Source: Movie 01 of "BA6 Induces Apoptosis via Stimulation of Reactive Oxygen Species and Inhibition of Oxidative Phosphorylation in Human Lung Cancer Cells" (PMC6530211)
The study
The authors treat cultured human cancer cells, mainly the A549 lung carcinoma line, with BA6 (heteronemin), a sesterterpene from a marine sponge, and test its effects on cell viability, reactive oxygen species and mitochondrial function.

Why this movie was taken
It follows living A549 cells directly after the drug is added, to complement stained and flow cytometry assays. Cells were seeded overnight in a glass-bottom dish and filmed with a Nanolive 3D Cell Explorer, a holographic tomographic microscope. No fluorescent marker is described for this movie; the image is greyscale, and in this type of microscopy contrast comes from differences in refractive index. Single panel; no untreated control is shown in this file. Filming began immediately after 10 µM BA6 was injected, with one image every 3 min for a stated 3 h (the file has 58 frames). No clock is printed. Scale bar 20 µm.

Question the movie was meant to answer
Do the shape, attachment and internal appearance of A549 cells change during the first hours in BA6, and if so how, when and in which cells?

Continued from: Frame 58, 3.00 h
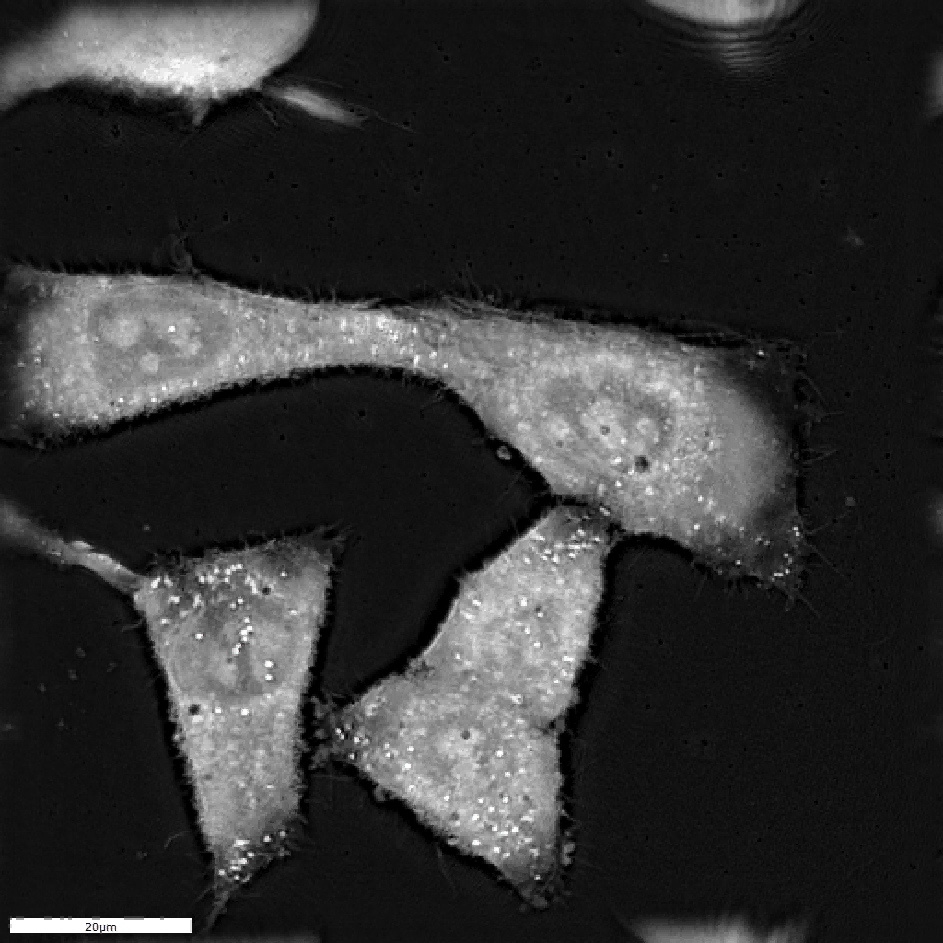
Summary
A549 cells stay flat by balancing actomyosin pull against adhesions to the glass, and within minutes of BA6 addition that balance tips unevenly toward contraction. The granular upper right cell recoils fastest, losing over 40% of its area in view within 6 min; its tethers give way around 0.58 h and it ends as a smooth, rounded margin at the edge of the field. The lower right cell withdraws from view by 0.21 h. The top cell pulls most of its bridge off a neighbour by 1.11 h, though a few strands last to about 2 h, and keeps receding, although its body also shifts sideways, so migration may contribute.

The lower central pair, which carries a few knobs from the first image, blebs heavily by 0.16 h and separates along a cleft, probably where the cortex fails. Blebs aside, its footprint falls to about 86% by 0.6 h, returns to about 95% by 1.95 h, dips again near 2.5 h and recovers by 3.00 h. The left triangle loses about an eighth of its footprint by 0.53 h and then broadens again, while the vacuole cell trades protrusions for retractions but stays spread. The elongated cell at the left changes least in outline. Nuclei that can be resolved remain intact and no cell visibly lyses, so cortical repair continues for 3 h.

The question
The movie answers this partly. Shape and attachment change, mainly in the first hour: compare 0.00 h with 0.32 and 0.74 h for the recoil of the upper right and top cells and the blebbing of the pair. Frames at 1.95, 2.37 and 3.00 h show the pair's partial recovery, while the two upper cells do not regain their lost area in view. Retraction is therefore partial in most cells, and complete detachment is not seen. Internal changes are smaller but begin earlier than the end: granules move, the two original vacuoles dwindle to one, and small low-index spots appear in nuclei from about 1.3 h and below the left triangle's nucleus from 1.68 h. The movie cannot establish that BA6 caused any of this, because there is no control and no pre-drug footage, and it reports neither mitochondrial function nor ROS. In other work, 24 h in heteronemin altered actin and raised phosphorylated talin in HEK293 cells (PMC6025351), so an effect on adhesion is plausible but untested at this time scale.

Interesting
First, the pair's blebbing largely reverses with BA6 presumably still present. This could mean adaptation, drug depletion or recovery from injection. I am confident of the reversal, not of its cause. Vehicle injection, a second BA6 dose, and LifeAct imaging with ROCK inhibition or an antioxidant would separate these.

Second, some cell–cell contacts widen while free edges withdraw: the neck joining the left and vacuole cells is 1–2 µm wide for most of the first 0.7 h, about 5 µm at 1.53 h and about 6 µm from 2.2 h, and the upper partner's tip, with its granules, appears to slide over or under the vacuole cell by 1.5 h. Cells may be shifting their anchorage from matrix to neighbours, or cytoplasm may simply be flowing in. I am confident of the change, not of its meaning; E-cadherin and paxillin reporters with traction force microscopy would test it.

Third, small low-index spots appear over or within nucleoli of the vacuole cell (from about 1.3 h) and the lower partner (from about 2.26 h), and in the upper partner's nucleus. They persist and move with the nuclei. They could be nucleolar cavities or overlying vesicles; nucleolar oxidation is reported as a general stress response (PMC5133708), but nothing here measures it. I am fairly confident the spots are real and not of what they are; z-stacks with nucleolar and endolysosomal markers would decide.

